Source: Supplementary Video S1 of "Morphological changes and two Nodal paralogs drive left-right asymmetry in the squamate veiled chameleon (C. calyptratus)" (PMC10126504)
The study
The authors examine how left-right asymmetry is set up in embryos of the veiled chameleon (Chamaeleo calyptratus), using gene expression, electron microscopy and live imaging. One question is whether motile cilia are involved.

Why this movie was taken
Kidneys of many animals contain motile cilia, so kidney was examined directly as a separate tissue from the early embryo. Both kidneys of one embryo, 95 days after egg laying, were minced, treated with trypsin, dissociated to a near-single-cell suspension and left to attach overnight in a glass-bottom dish. No genetic change or drug treatment is described. Single greyscale view in transmitted white light, 60x objective, recorded at 100 frames per second; no fluorescent marker is shown. Beads 2 µm across were added to the medium to make movement easier to see. No clock or scale bar is visible in the frames supplied; whether playback matches the recording rate is not stated.

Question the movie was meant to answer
Do dissociated kidney cells carry motile cilia, and is there any movement at cell surfaces or of nearby beads?

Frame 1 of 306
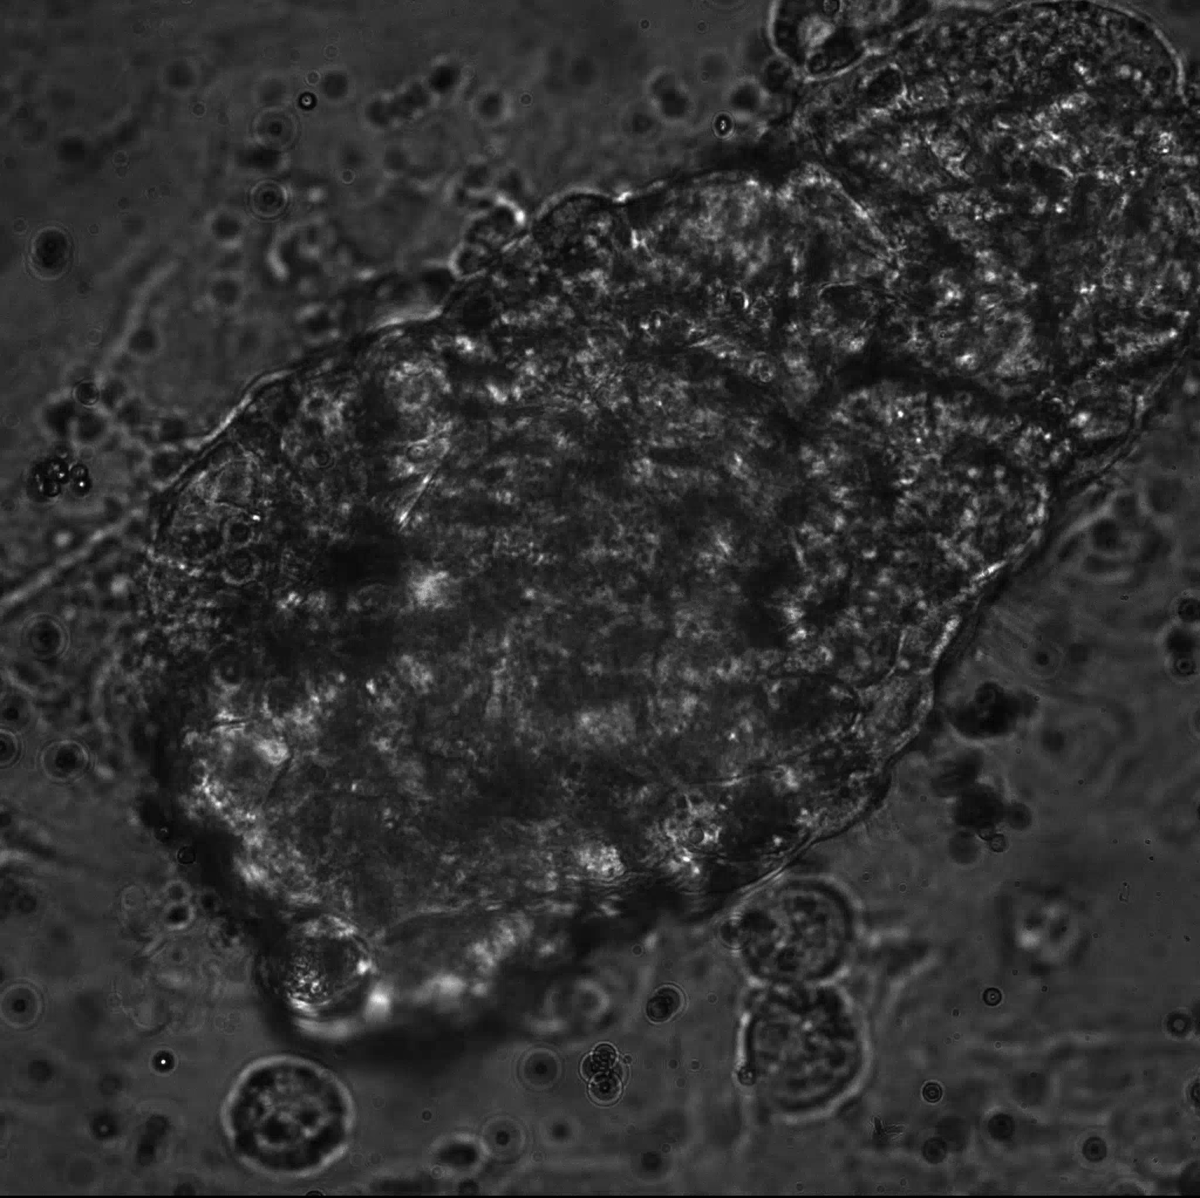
Trypsin has left part of this embryonic chameleon kidney intact: a thick, multicellular piece with a continuous smooth border, probably a length of tubule or several packed together, surrounded by a few rounded single cells that have lost their neighbours. The 2 µm beads, small ringed discs lying free or in clumps, will act as flow tracers.

In other vertebrates, including reptiles, some nephron segments carry multiciliated cells. Their cilia bend when dynein arms slide the axonemal microtubules, and many beating together push fluid along the lumen. Most other kidney epithelial cells bear a single, usually non-motile, primary cilium. Motile cilia that survived dissociation should sweep back and forth and stir nearby beads, well beyond the random jitter of Brownian motion.

At this moment the fragment looks structurally preserved, and the rounded cells keep distinct outlines and granular contents, though that does not prove they are alive. Along the fragment's flank, beside the dark bead or debris clumps and near the paired round cells, fine hair-like lines project into the medium. They could be a tuft of cilia, but matrix fibres or diffraction at the thick edge could look similar. A single frame cannot show beating, so motility remains open.

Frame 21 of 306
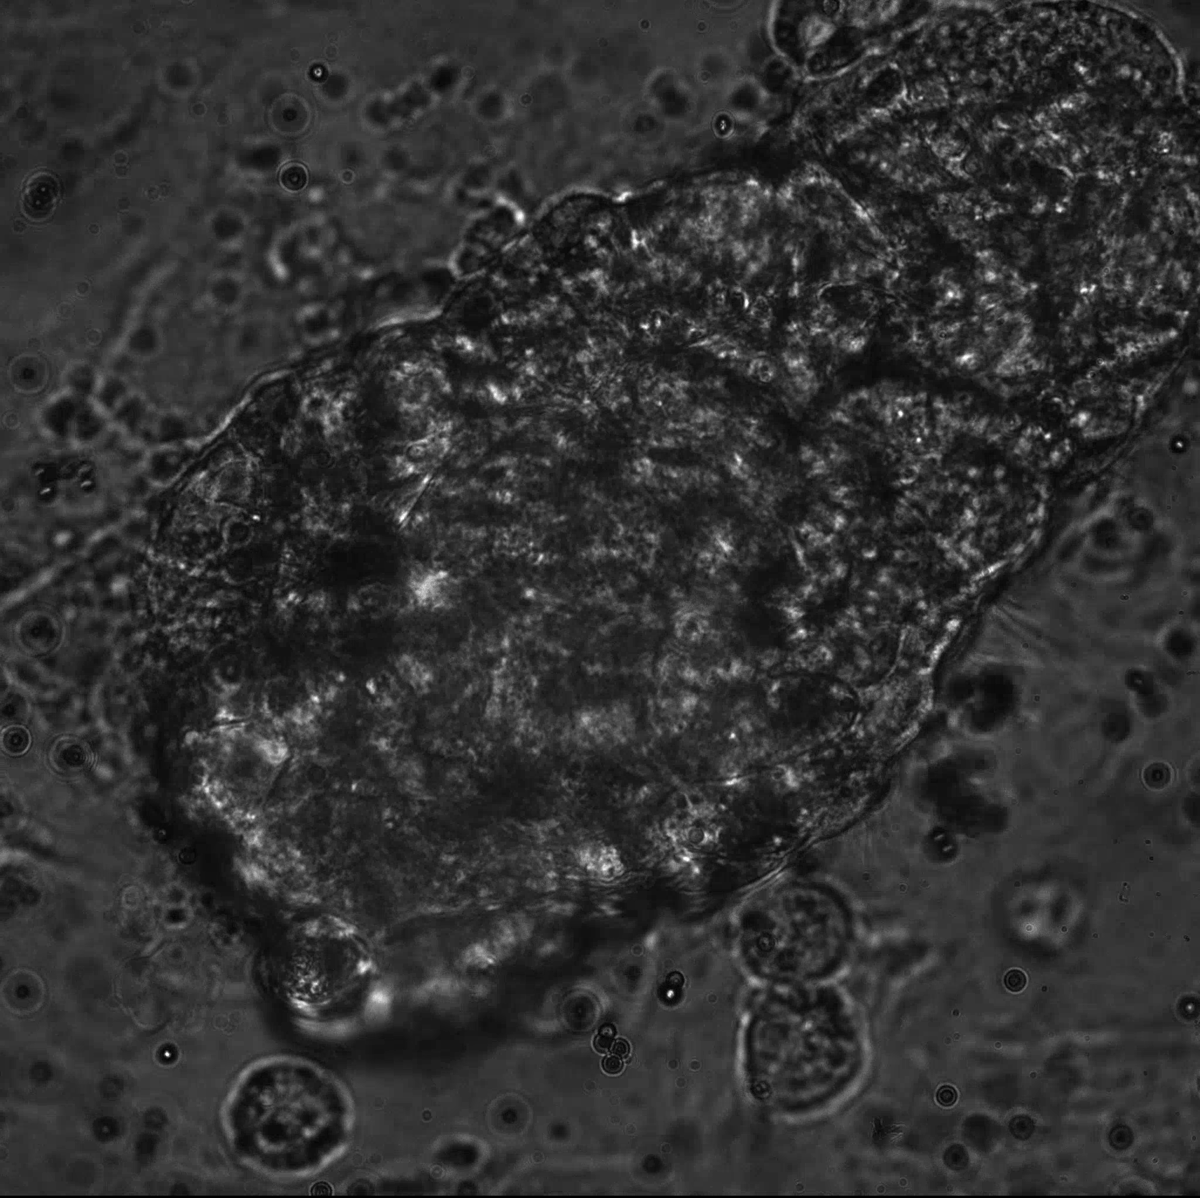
Cilia on the fragment's flank are very probably beating and stirring the medium. The hair-like tuft keeps its base on the cell border while its shafts change angle and blur, then reappear as a splayed, straight bundle, with a new posture at almost every exposure. Matrix fibres or edge diffraction should not do this while the tissue stays still, so motile cilia now fit best, presumably driven by axonemal dynein. Shorter hairs project farther along the same flank. Each exposure is shown twice, so these frames hold about ten, or 0.1 s if they followed one another at the recording rate.

The bead clumps facing the cilia tumble between exposures yet stay close by, held by recirculating flow or some attachment. Off the opposite flank another clump swings and smears, and a thin curved line shows beside the border in one exposure, so a second ciliated patch is possible. Free beads elsewhere shift by a bead diameter or more, too far for Brownian motion in this time, though bulk drift could contribute. The rounded cells stay in place.

Cilia on the outside question my reading of an intact tubule: they normally face the lumen, so this flank may be apical surface exposed by tearing or eversion.

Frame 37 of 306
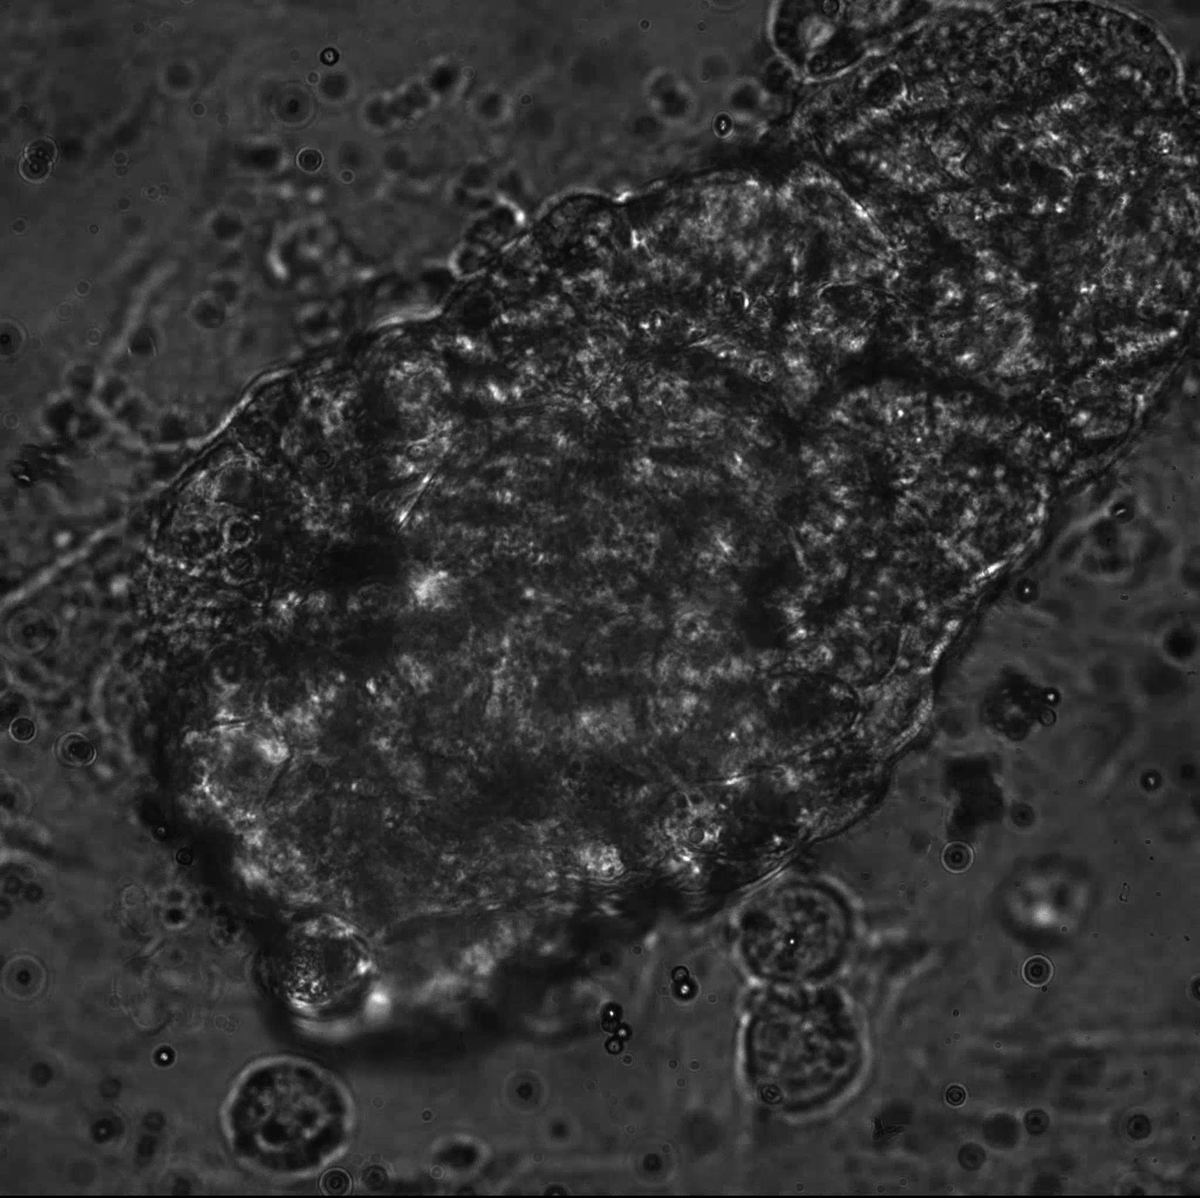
The cilia keep beating and driving fluid. Over eight distinct exposures (about 0.08 s if consecutive), the tuft lies straight and splayed, bends into a short blur, splays again, then blurs and fades at the border. This repeated change of posture from a fixed base is the best evidence yet that the cilia actively bend. One exposure does not predict the next, so the beat is too fast for these views to give its rate.

The flow differs from place to place, which weakens my earlier bulk-drift caveat. Beads below the fragment move toward the ciliated side, while beads off the opposite flank run along and away from the tissue, each by about a bead diameter. A few probably stuck beads, the fragment and the rounded cells stay put. The nearest clump rotates and is pushed away from the flank, and beads come into and out of focus, so flow is probably three-dimensional.

Off the opposite flank, the clump smears again and thin curved lines appear briefly against the border, as beating cilia there would look. The rounded cells show no cilia; a bead passing over one of the pair is probably just carried by this flow.

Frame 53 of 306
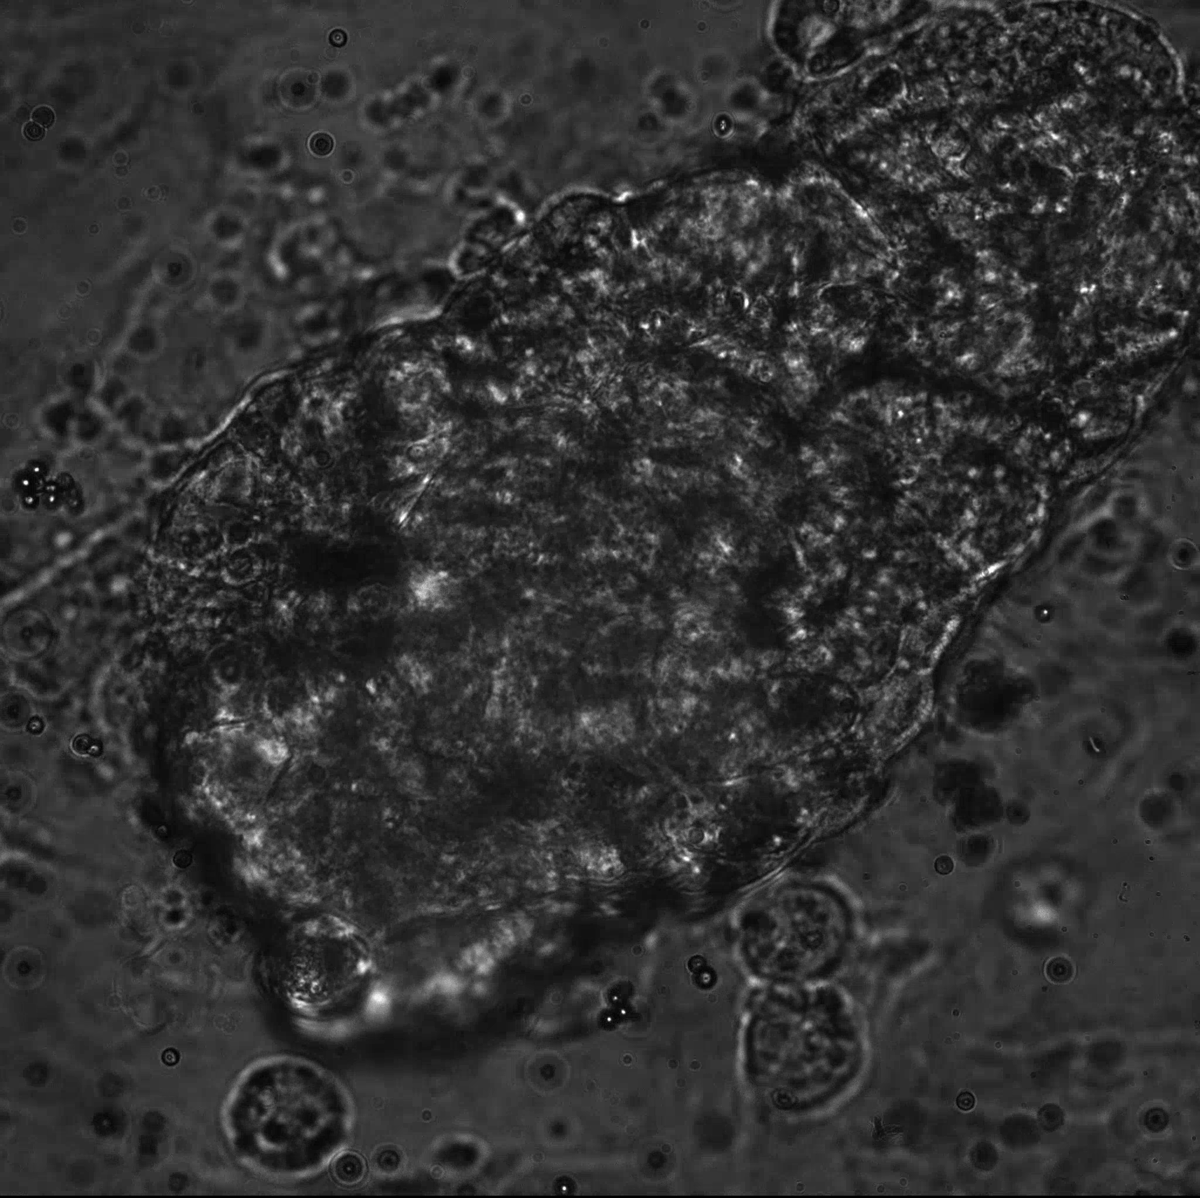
The ciliary tuft goes on bending and recovering from a fixed base. Its shafts fan out straight in some exposures and collapse to bright spots or a short blur at the cell border in others. The order is irregular and each exposure differs from the last, so the cilia probably beat at a rate close to or above what this sampling can follow. Shafts spreading together suggest many cilia beating partly in step, probably on one or a few multiciliated cells.

The nearest bead clump turns and swings back toward the flank after its earlier outward push, as expected if it is trapped in an eddy or attached beside the cilia. Beads there also reposition more irregularly than those farther away.

Free beads around the fragment share part of their motion, so some chamber drift is likely. It cannot be the whole cause, because those below move toward the ciliated side while those off the opposite flank move mostly along and away from the tissue. A thin curved line again shows briefly at that opposite border, and the clump there keeps smearing. The rounded cells stay in place and show no beating cilia.

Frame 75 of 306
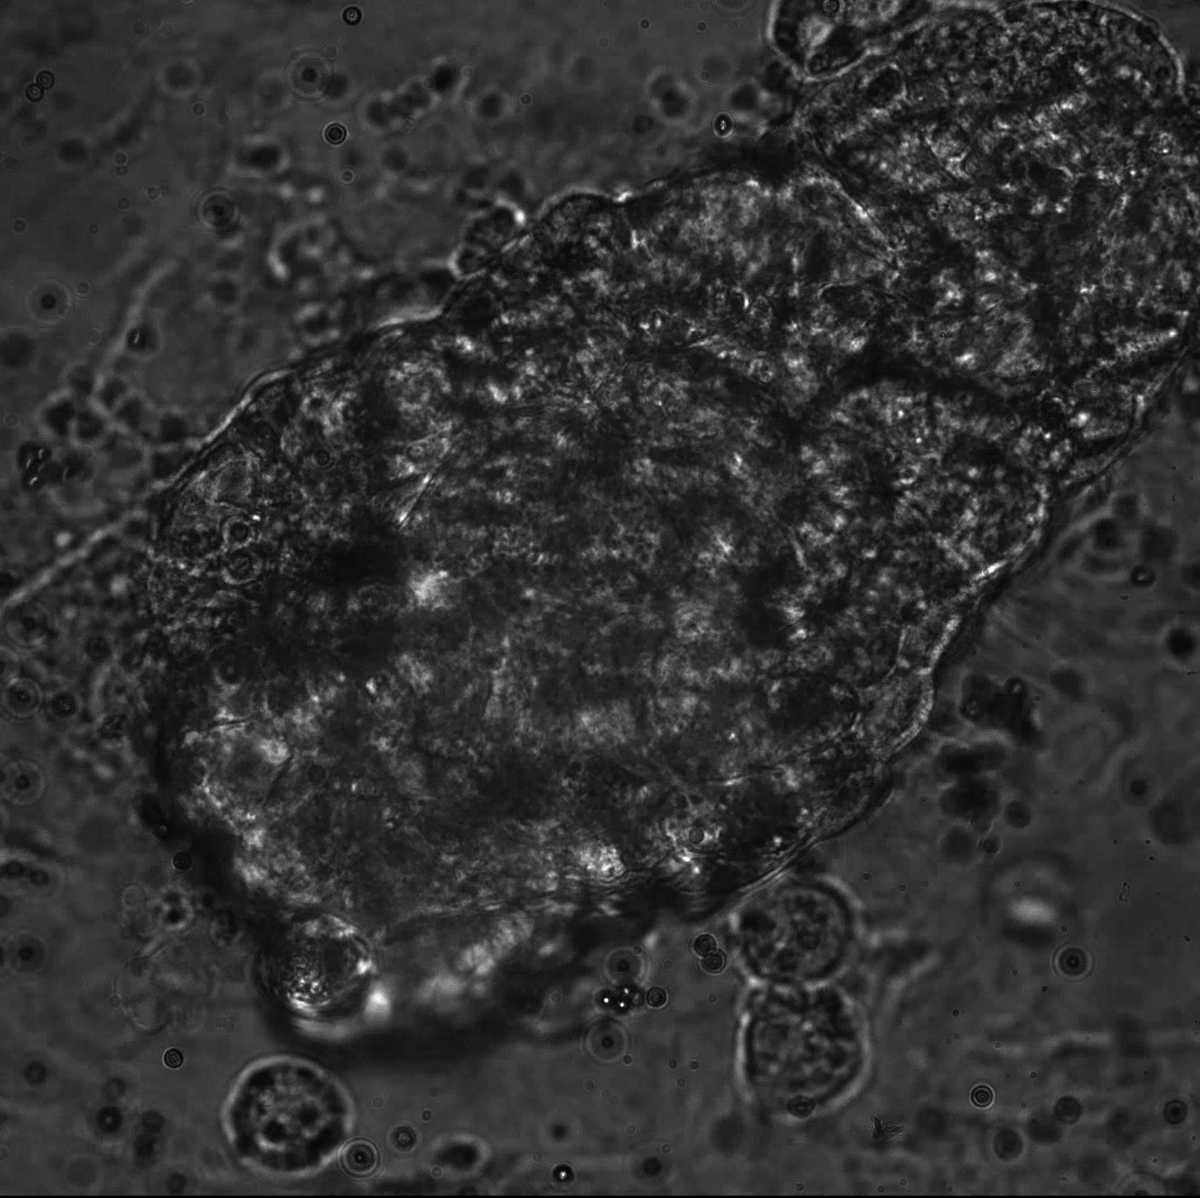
The cilia keep beating, so overnight culture has left enough ATP and working dynein to power them. The tuft fans out and folds to a blur at the cell border several times over about eleven exposures, but with no regular order, so these frames do not give a beat frequency.

The ciliated surface extends beyond the tuft, because short hairs come and go along the flank near the bead clumps. Those clumps tumble without leaving, perhaps struck or held by cilia rather than only trapped in an eddy.

Many free beads share a modest drift, but off the opposite flank a clump swings, smears into streaks and rocks in and out of focus. Thin curved lines appear against the border there in single exposures and are gone in the next, much as cilia do when their stroke carries them through focus. A second ciliated patch is therefore likely on that side. The rounded cells remain still.

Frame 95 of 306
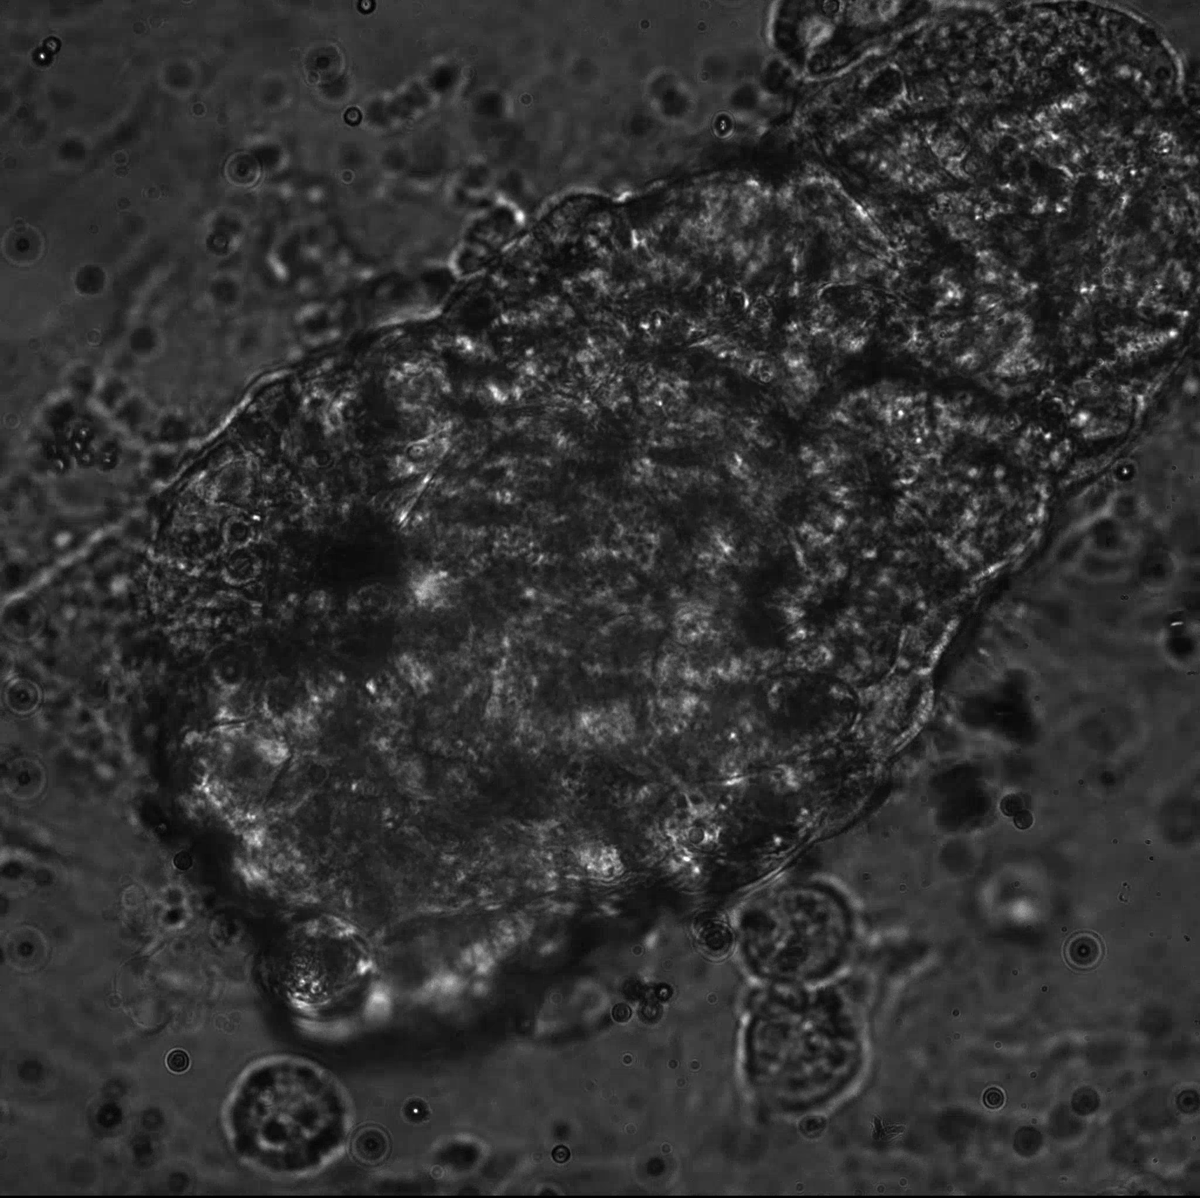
The ciliated flank moves fluid much faster than the medium moves elsewhere. One bead, if it is the same in successive views, closes on the shaft tips by about five bead diameters within three exposures, then swings along the flank past the upper clump and slows. With the 2 µm beads as a ruler, that is a few hundred µm/s if exposures followed one another at the recording rate, and less if some were dropped. Beads far from the cilia shift only about a tenth of a diameter per exposure, largely in a shared direction. This steep local difference does not depend on the clock, and it fits active pumping far better than Brownian motion or drift alone.

The tuft fans and fades repeatedly, then shows as shorter hairs, so beating continues without a clear frequency. The clumps beside it keep turning, and a bead pair swings around one clump's edge without leaving. That favours tethering, perhaps by mucus or sticky debris, over my simple eddy explanation. Off the opposite flank, the clump is smeared and displaced again, and a thin line flashes at the border. The rounded cells stay still with no visible cilia.

